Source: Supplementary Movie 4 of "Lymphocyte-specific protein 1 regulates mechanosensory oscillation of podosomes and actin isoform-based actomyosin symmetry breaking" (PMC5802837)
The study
The authors use siRNA to lower the amount of LSP1 (lymphocyte-specific protein 1, an actin-binding protein) in primary human macrophages grown from blood monocytes. They then examine the cells' shape, movement and podosomes, which are small adhesion structures with an F-actin-rich core on the side of the cell facing the substrate.

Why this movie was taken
It belongs to a set of three films comparing control siRNA with two different LSP1 siRNAs. This one shows a macrophage treated with LSP1 siRNA #2; the control is a separate movie. The cell expresses Lifeact-TagRFP, shown in grey, which labels F-actin, including podosome cores. LSP1 itself is not labelled. Single panel, spinning-disk confocal, live at 37 °C on a glass-bottom dish, about 4 days after siRNA transfection. One frame about every 60 s for about 1 h; the clock (h:min:s) is at top right. Scale bar 10 µm.

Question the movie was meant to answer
How are podosomes arranged in a macrophage treated with LSP1 siRNA, and does their arrangement, or the cell, change over an hour?

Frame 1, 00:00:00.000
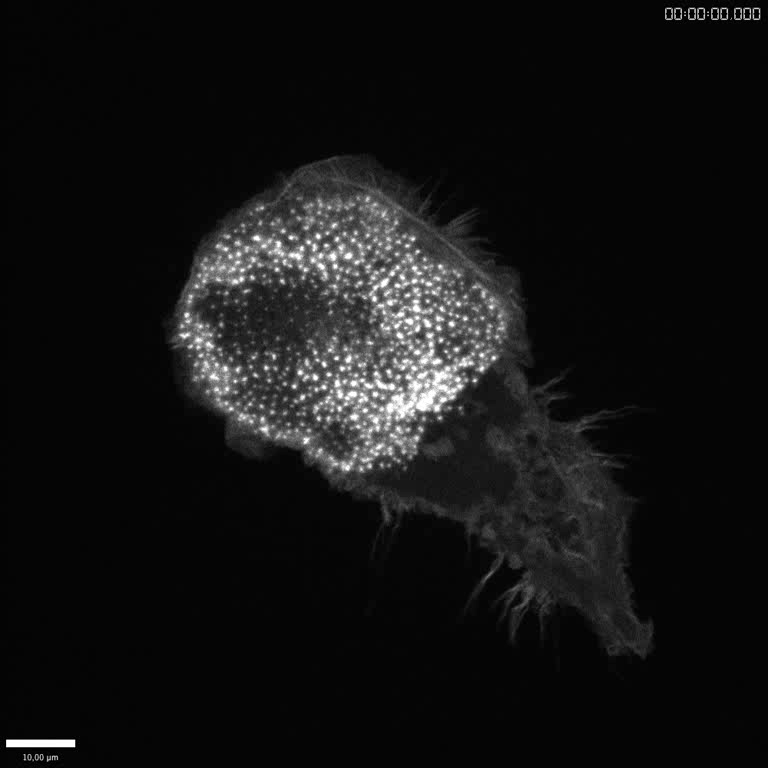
This primary macrophage grips the glass through podosomes, each an Arp2/3-nucleated F-actin core surrounded by an adhesive ring and tied to its neighbours by contractile actomyosin cables. Podosomes normally turn over within minutes, so a macrophage can keep remodelling its adhesions, probing the substrate and degrading matrix as it moves. LSP1 binds F-actin, and the experiment asks whether lowering it alters how podosomes are distributed or how the cell behaves. Lifeact reports F-actin only, so neither LSP1 nor the knockdown level in this cell can be seen.

At the start the cell is strongly polarised. Hundreds of discrete cores, roughly a micrometre or so apart, fill a broad lobe about 45 µm across, while the tapering extension has almost none. Cores are crowded and brightest where the lobe meets this extension, and sparser and dimmer in an oval central zone, perhaps beneath the nucleus or where the membrane lies slightly off the focal plane. A thin, podosome-free lamella with fine actin bundles borders part of the lobe. The extension bears a faint cortical meshwork and thin spikes, either filopodia or retraction fibres. It may be a trailing tail, but a single frame cannot show direction, and any LSP1 effect requires the control movie.

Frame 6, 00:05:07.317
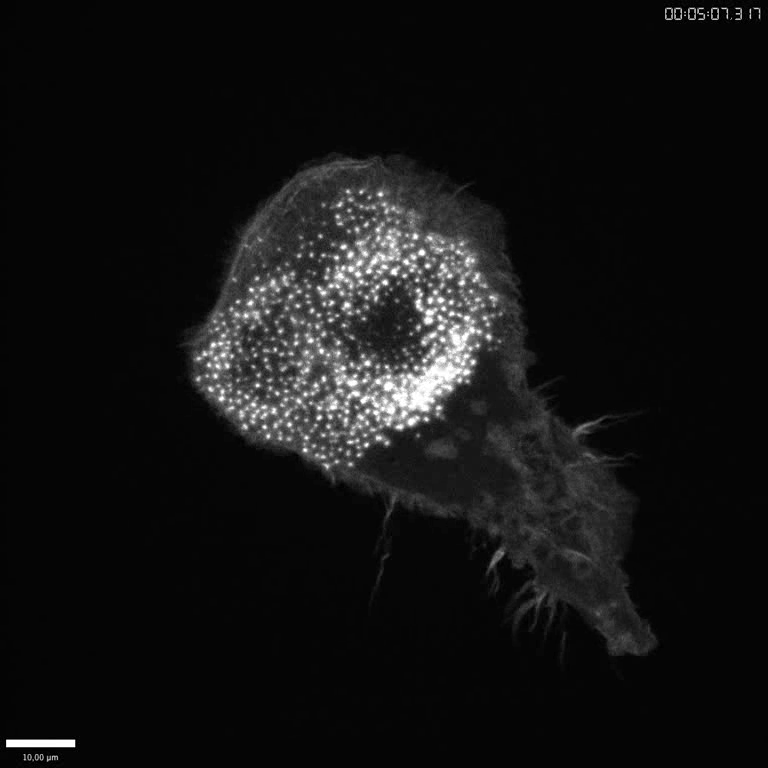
The macrophage is dissolving and rebuilding whole neighbourhoods of podosomes within minutes, while its overall polarity holds. The core-poor central zone shifts toward the extension by about 1 min, then fills with diffuse F-actin and fine puncta, and by 3–4 min is largely repopulated by discrete cores. A new, smaller clearing opens nearer the extension by 5 min. This weakens my suggestion of a fixed shadow beneath the nucleus; a travelling zone of core disassembly and Arp2/3-driven renewal fits better, though transient lifting of the ventral membrane remains possible.

Along the flank opposite the extension, the edge draws in by several micrometres and becomes lined with arc-like actin bundles, and cores behind it thin out from about 3 min, probably as local actomyosin contraction favours podosome loss. On another flank, a podosome-free lamella spreads over the former spikes, probably by branched-actin protrusion. The dense cluster bordering the extension persists, and the extension's tip barely moves, so there is no net migration yet.

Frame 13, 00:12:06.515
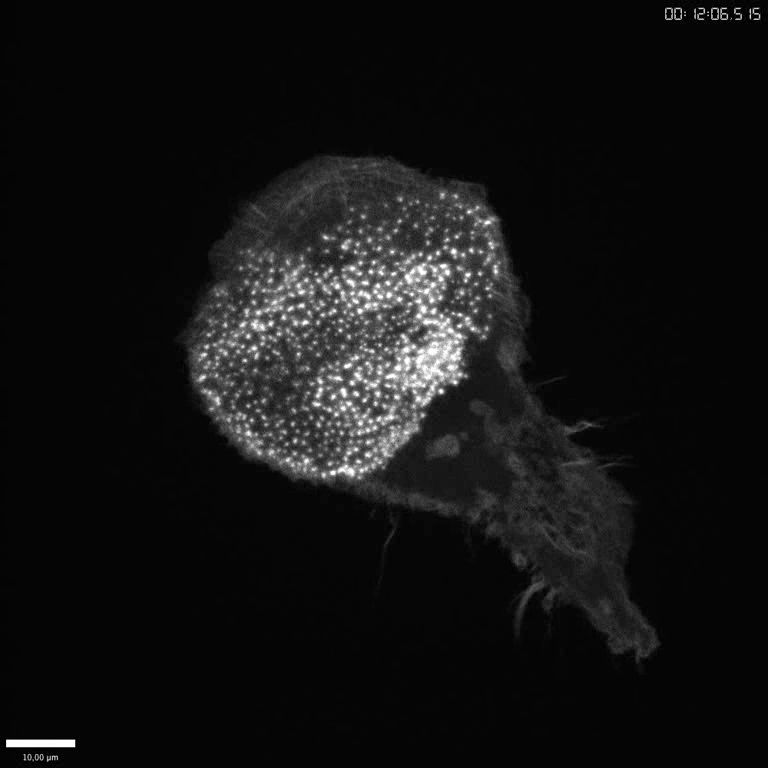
The macrophage keeps tearing down and rebuilding its central podosomes in repeated rounds, each lasting about two to four minutes. The clearing near the extension fills with diffuse F-actin and fine puncta by 6 min. A minute later a much larger clearing, some 20–25 µm long, opens across the lobe's centre, including territory that still held discrete cores. Haze refills most of it by 8 min, a two-part clearing opens again at 9 min and shrinks at 10 min, haze covers the centre at 11 min, and discrete cores return by 12 min. The recurrence suggests an excitable actin cycle: near-synchronous collapse, diffuse polymerisation, then condensation into cores. Faint puncta left inside the large clearing favour disassembly over membrane lifting, though lifting could contribute.

Peripheral podosomes largely persist, and cores advance into the lamella on one flank. Opposite the extension, a thin lamella has spread 1–2 µm beyond the actin arcs, so only part of the earlier retraction of nearly 5 µm there has been recovered. The extension stays core-poor and anchored; the cell is remodelling its adhesions, not migrating.

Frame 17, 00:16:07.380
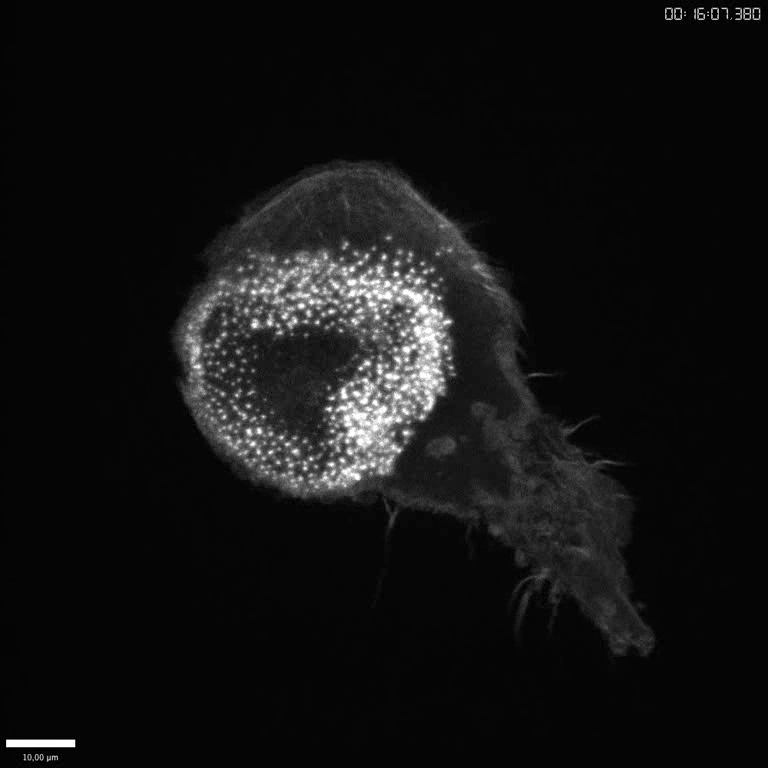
The macrophage is now withdrawing podosomes from one side of the lobe and compacting the rest into a ring, as its central cycle continues. Cores on the shoulder that had advanced into the lamella thin out at 13 min and are almost all gone by 15 min, so that advance was temporary and the periphery is less stable than I suggested. The shoulder's edge then rounds inward by several micrometres, leaving a core-free lamella bordered by fine actin bundles and short spikes, probably retraction fibres. Loss of these adhesions probably lets cortical actomyosin draw the edge in, although rising contractility could itself dissolve them.

A clearing opens off-centre at 13 min, refills by 14 min, and is followed by a roughly 15 µm void at 16 min, consistent with repeated collapse and renewal. Cores crowd along the ring, through new assembly, inward drift or both; one-minute sampling cannot separate these. The opposite margin creeps outward by 1–3 µm, while the extension stays put, so the lobe is reshaping rather than the whole cell migrating.

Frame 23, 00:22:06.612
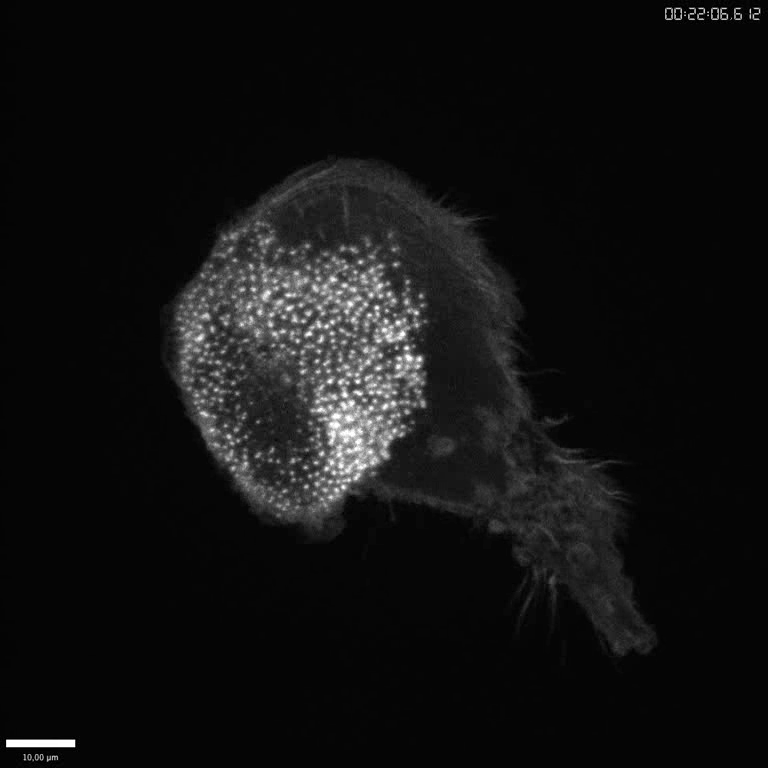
The macrophage is shifting its podosome field away from the extension, by losing cores at the border facing it and adding them at the opposite side. From about 19–20 min that border becomes notched and patchy, and by 22 min much of it has retreated roughly 4 µm, leaving core-free ventral cortex. Meanwhile, haze and then discrete cores spread from 19–20 min into the corner between the lobe and the shoulder on the flank opposite the extension, ground that lost its cores in the first minutes. The part of the shoulder stripped at 13–15 min stays bare, so this is not a return to the same site. The outer margin pushes out by 1–4 µm, more where a small ruffle-like protrusion forms at the end of the lobe away from the shoulder. Turnover biased toward the outer margin probably drives the shift, though drift of cores could add to it.

The central cycle continues: haze invades the 16 min void from its extension side and covers most of it by 18 min, leaving a darker pocket at the end away from the shoulder. A new elongated clearing crosses the lobe at 19–20 min, partly refills at 21 min, and reopens as an oval gap at 22 min. This directional spread fits a travelling actin wave.

The extension's tip remains anchored, so the lobe is advancing without its tail.

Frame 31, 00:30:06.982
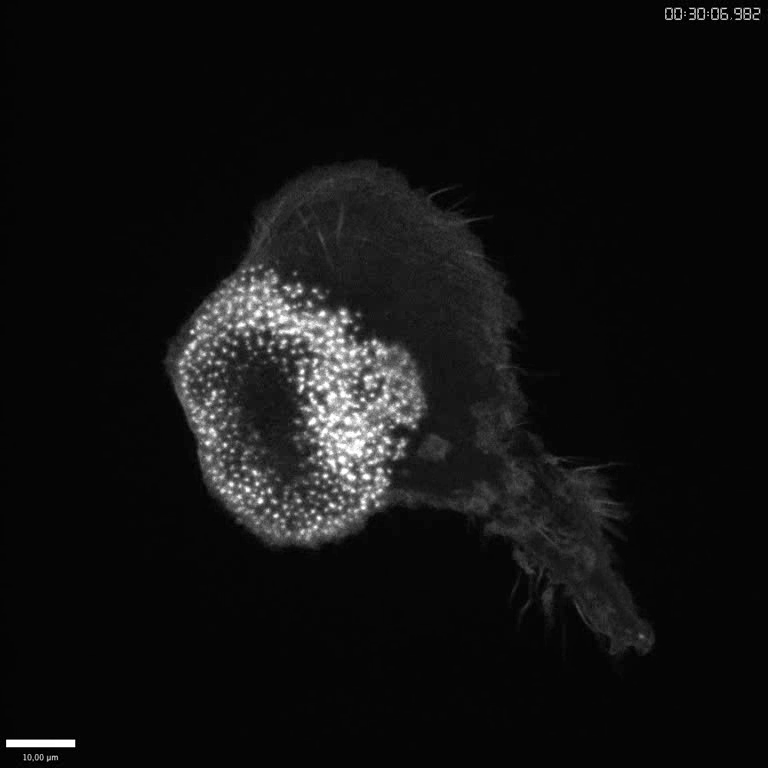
The macrophage is losing more podosomes than it replaces, so its adhesions contract into a smaller ring without packing closer. From 23 min the cores that had just returned beside the shoulder thin to stragglers, and by 29–30 min nearly all are gone, leaving a broad core-free cortex crossed by straight actin bundles. The count falls by about 15%, from roughly 480 to 410, while nearest-neighbour spacing stays near 1.2 µm. The nearby edge draws inward by 3–6 µm, again pairing podosome loss with retraction, though the frames cannot show which drives which.

The rear border retreats until about 25–26 min, then reverses along its tail-facing part: a rounded bulge of fine, crowded puncta and diffuse F-actin regains 3–5 µm toward the extension by 30 min, probably fresh Arp2/3-driven core assembly. Nearer the shoulder the border keeps retreating. This corrects my view of a sustained shift away from the extension. Cores also fill the former ruffle as that margin advances.

The central cycle becomes strikingly regular: the centre is clear at 24, 26, 28 and 30 min and holds haze and puncta at 25, 27 and 29 min. That looks like a cycle of about two minutes, but frames a minute apart can only just resolve this, and a faster rhythm would look the same. The tail is still anchored.

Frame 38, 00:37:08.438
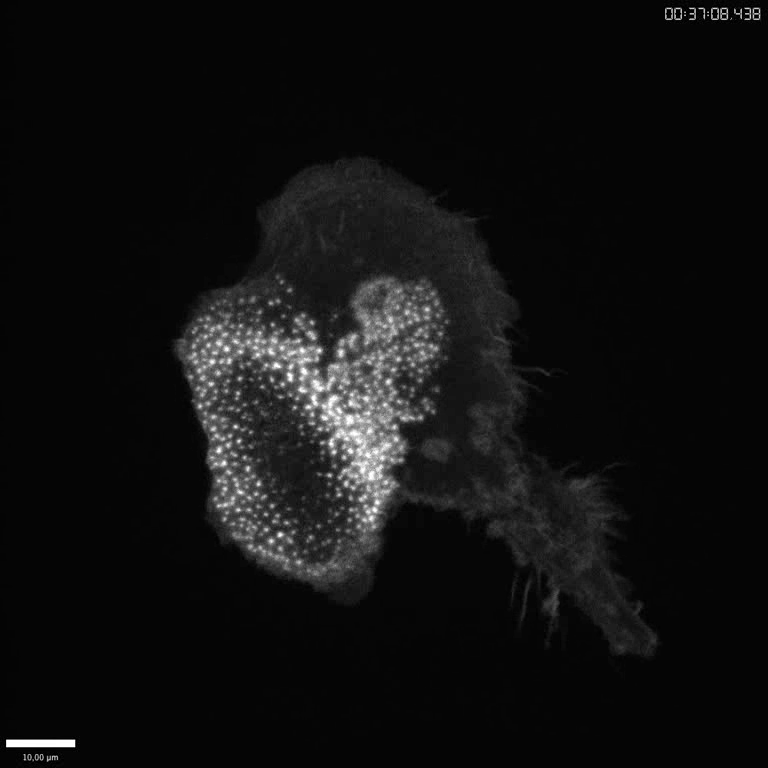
The macrophage is recolonising the abandoned shoulder from within, by growing a new podosome lobe out of the rear bulge. This bulge extends about 9 µm into the core-free cortex in 7 min. Its rounded front is diffuse F-actin and fine puncta, and discrete cores appear behind it by 34–35 min. At 37 min a ring-like bud of F-actin forms at its tip. A travelling front of Arp2/3-driven polymerisation that condenses into cores fits this sequence, though group drift could contribute. The notch between lobe and main ring deepens as cores thin along the ring's shoulder side, so my picture of a simple contraction into one smaller ring no longer holds.

In the centre, haze follows the 30 min void, and clearings return at 33, 35 and 37 min with haze at 34 and 36 min, continuing the near two-minute alternation. The end of the main lobe away from the shoulder pushes out a core-poor lamella from about 33 min, and cores advance several micrometres behind it. The tail tip stays anchored, so the cell is elongating its front rather than translocating.

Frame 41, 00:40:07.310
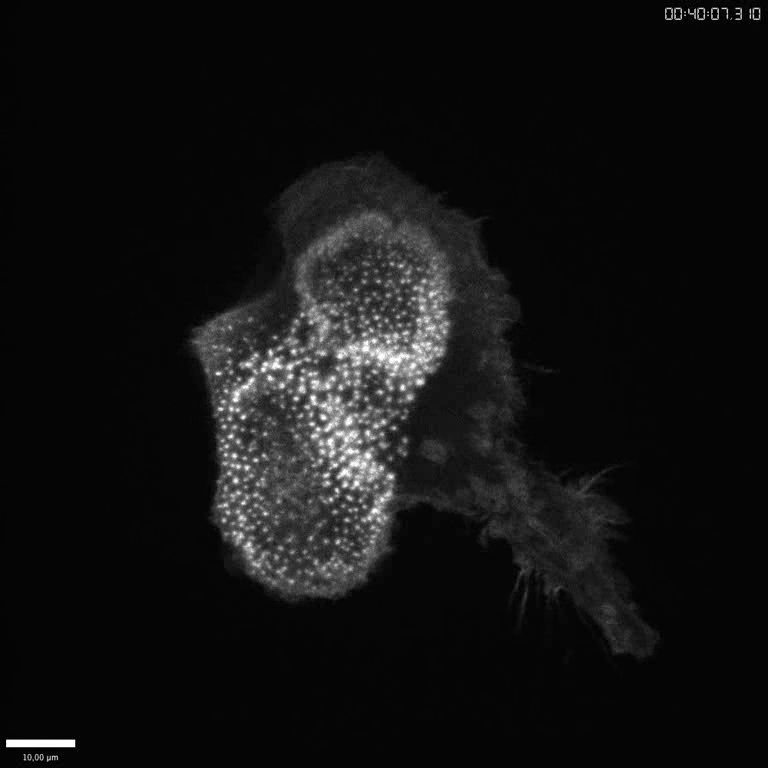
The macrophage is recolonising the shoulder with a circular actin wave that leaves podosomes behind it. The ring-like bud has widened from about 7 µm to just over 20 µm, its rim advancing roughly 3 µm/min, faster than the earlier bulge. The rim is diffuse F-actin and fine puncta, and discrete, well-spaced cores fill in behind it from 38 to 40 min. That order favours Arp2/3-driven polymerisation condensing into cores and makes group drift a weak explanation. Because the shoulder's outer edge hardly advances, the wave runs through cortex that had already spread. It stays put on its tail-facing side, perhaps because that cortex is refractory or lacks nucleators.

The ring fuses with the main field, closing the notch, and a dense band of cores marks their junction. Meanwhile, cores thin at the main lobe's upper corner and the adjoining edge draws in 2–3 µm. Centrally, haze appears at 38 min, clears by 39, then returns with puncta. The tail remains anchored.

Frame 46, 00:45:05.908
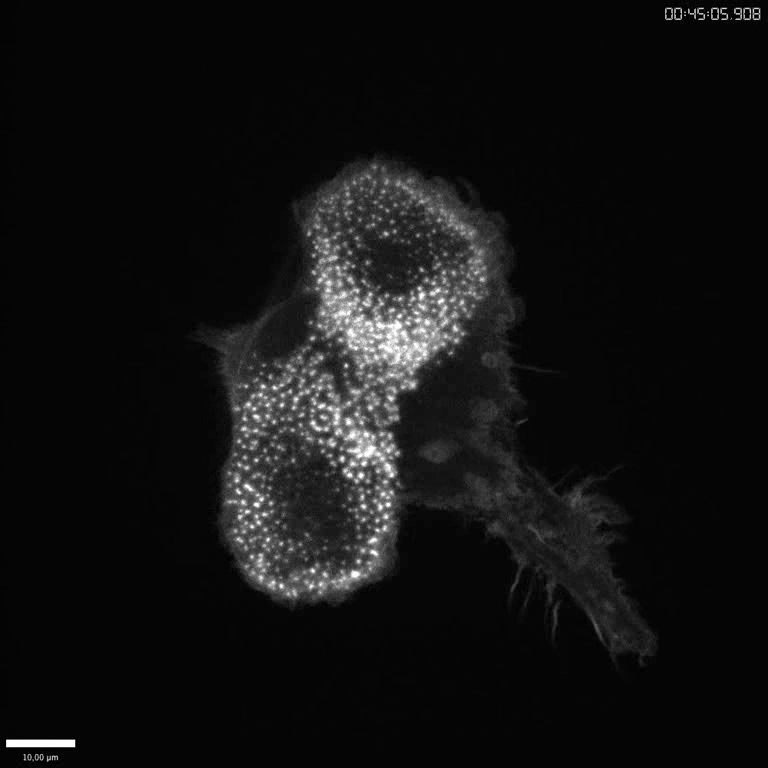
The macrophage now holds its podosomes in two linked fields, as the wave finishes recolonising the shoulder. Toward the shoulder's apex and the side facing the old lobe's corner, the rim keeps moving at about 3 µm/min and reaches the margin by 42–43 min. Toward the flank that leads to the tail it slows to about 1 µm/min and is still approaching the edge at 45 min. That flank's margin is not passive: it ruffles and advances about 4 µm, while the edge facing the old lobe's corner draws in 2–3 µm, so the new lobe is shifting as well as filling. Pushing by polymerisation behind this margin is a possible cause. The wave's diffuse front has resolved into discrete cores, supporting polymerisation followed by condensation.

The new field then cycles like the old one: both centres clear at 41, 43 and 45 min and regain haze or puncta between. This could reflect cell-wide coupling, but one-minute sampling can alias the rhythm and focus shifts could mimic synchrony.

At the old lobe's shoulder-side corner, cores vanish by 42–43 min and the adjoining edge draws in 3–4 µm, leaving a spiky, actin-bundled tether, probably still adherent. Cores also thin between the fields, partly reversing the fusion I described. The tail stays anchored, so adhesion is being redistributed without net migration.

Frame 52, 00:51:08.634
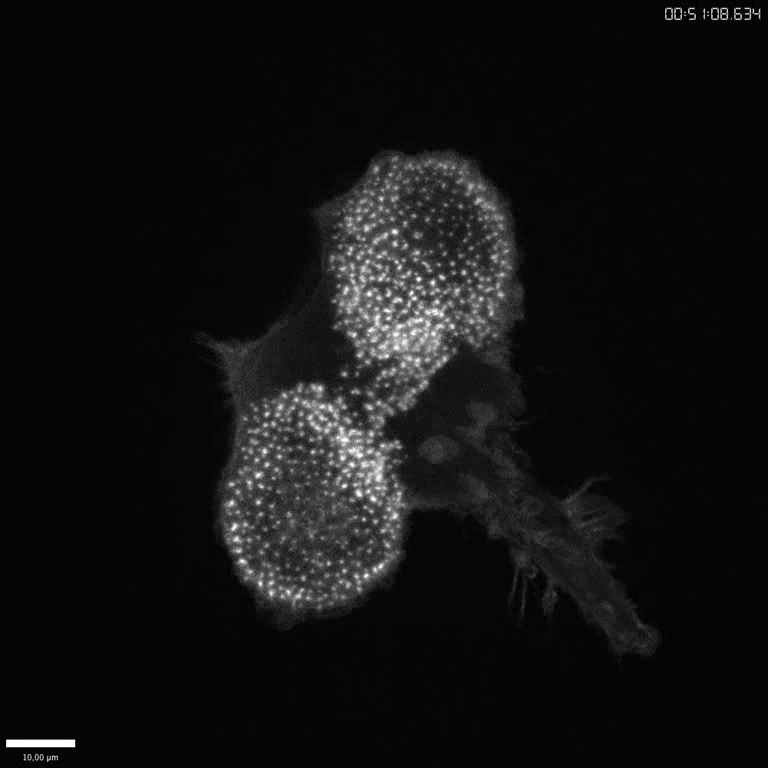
The macrophage is splitting its podosomes into two nearly separate fields by losing cores between them. The older field's border beside the spiky tether pulls back about 6 µm and rounds off, and by 51 min only a thin, patchy bridge remains. Meanwhile the newer field moves 3–4 µm away from the tether, losing cores on the near side as they fill the far-side lamella and start down that flank toward the tail. The newer lobe's apex pushes out another 5–6 µm while its near-side edge draws in 3–4 µm, so this lobe is advancing locally, again pairing podosome loss with retraction. Its dense band beside the bridge loosens, so local disassembly with outward-biased renewal probably contributes, though drift could too.

The two centres now look out of step: at 47 and 49 min the old one holds haze and puncta while the new one has a clearing, and at 48 min this reverses. That weakens my suggestion of cell-wide coupling, as well as a uniform focus shift, and favours locally generated actin cycles, although one-minute sampling may still alias them. The tail remains anchored.

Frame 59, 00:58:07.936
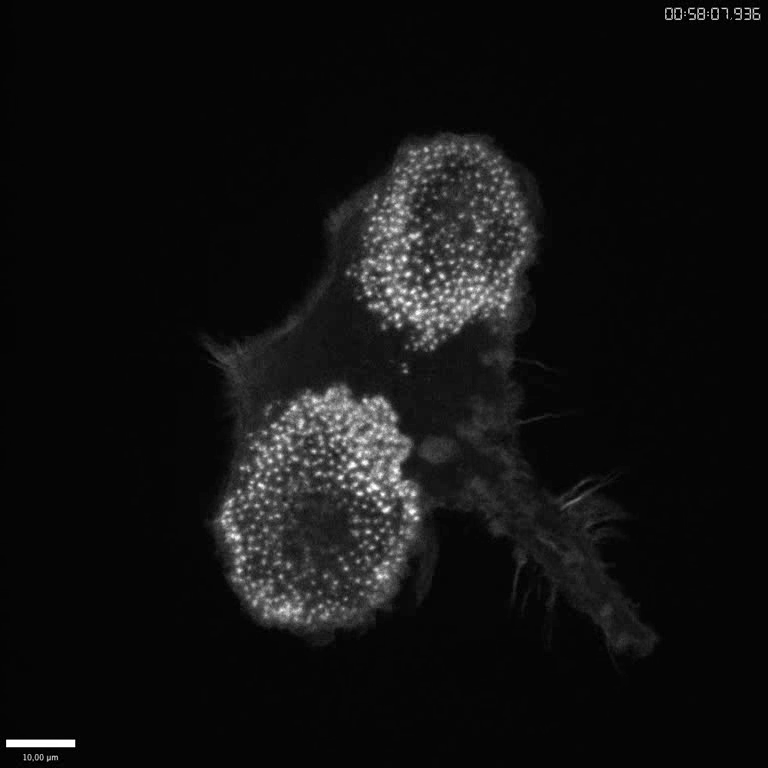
The macrophage completes the split of its podosome field, leaving two separate fields on a still continuous cell body. The bridge persists to 53 min, breaks into clumps, including a small ring-like one, at 54 min, and is reduced to a few stray cores by 56–58 min. Cores vanish in place, leaving podosome-free cortex, so local disassembly without replacement fits better than the two fields pulling apart. The concave edge between them is now lined by a distinct actin bundle, possibly contractile.

The newer field moves a further 3 µm outward, losing cores on its tether side, while its dense inner band resolves into discrete cores. From 56 min the older field's facing border becomes scalloped with haze and crowded puncta, like the bulge that seeded the shoulder, so probably fresh polymerisation. Its opposite margin also advances about 3 µm.

Both centres keep cycling, and both are clear at 57 min, so their phase relation varies. With the tail anchored, the hour brought podosome redistribution without net migration; whether LSP1 loss matters requires the control.

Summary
This macrophage adheres through podosomes, F-actin cores that it continually dissolves and rebuilds, so it can move its adhesions without moving as a whole. At 0 min, about 570 cores fill one broad lobe, and the tapering extension has almost none. The lobe's centre repeatedly clears, fills with diffuse F-actin and regains puncta or cores, from about 24 min in near two-minute alternation. One part of the shoulder loses its podosomes by 15–16 min. Cores return after about 19 min only to a neighbouring corner and are nearly gone again by 30 min, when about 410 remain. From 30 to 37 min, a bulge of crowded puncta grows back into the shoulder. A ring-like actin wave then spreads across it at about 3 µm/min, leaving discrete cores behind and reaching the apex by 42–43 min. Polymerisation, probably Arp2/3-driven, condensing into cores fits this order, and the count recovers to about 530. The new lobe's far margin then advances while cores between the old and new fields disappear; only strays remain by 56–58 min. Where podosomes are lost, the edge often draws in. The extension's tip stays within about 0.5 µm, so the cell reshapes without net migration.

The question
The movie answers the descriptive question clearly for this cell. Its podosomes are numerous, discrete and clustered, and their arrangement changes markedly: a broad lobe (0 min), a ring (16 min), a smaller field (30 min), two linked fields (45 min) and two separate fields (58 min). The cell becomes a branched shape with two podosome-bearing lobes, a spiky tether and the same anchored tip, while its area and core spacing stay nearly constant.

This movie alone cannot show that lowering LSP1 causes this, since it contains one cell and no readout of knockdown. The companion films help. In the control film, two macrophages keep one podosome field over most of their underside: frames 30 min apart share about 87% of their combined podosome territory, against 42% here and 47% in the siRNA #1 cell, whose field also buds, rings and relocates. Unstable cluster position therefore recurs with both siRNAs and is absent from the control film, consistent with an LSP1 effect but resting on very few cells.

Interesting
First, the central clear-and-refill cycle is not special to lowered LSP1: the round control macrophage shows almost the same near two-minute alternation. What differs is that fields in both siRNA-treated cells spread, bud and die. The events are certain; the period is not, because one-minute frames sit at the limit of sampling. Macrophage podosome F-actin oscillates with periods of 30 and 44 s, and actin rings in macrophages on a phagocytic surface oscillate every 166 s and expand at 2.4 µm/min, close to the wave here [PMC12111861]. Focus drift is an unlikely cause, because the tail's actin texture does not vary with the centre and the two centres fall out of step at 47–49 min. Imaging every 2–5 s by TIRF with Arp2/3 and membrane markers, then adding CK-666, would test the mechanism.

Second, one field becomes two, each with its own clearing, and the edge between them becomes concave and actin-bundled. The split is certain; competing fronts or local contractility is a guess. Myosin-II imaging, local blebbistatin photoinactivation and counts of splitting in many control and knockdown cells would help.

Third, a faint round F-actin patch, roughly 3–4 µm across, sits in nearly the same place beside the extension throughout the hour, with similar patches nearby, while cores never settle on it. It might mark a stable membrane contact or an organelle pressing on the cortex. Its persistence is fairly clear, its identity unknown. Interference reflection microscopy, with membrane, integrin and organelle markers, could identify it.

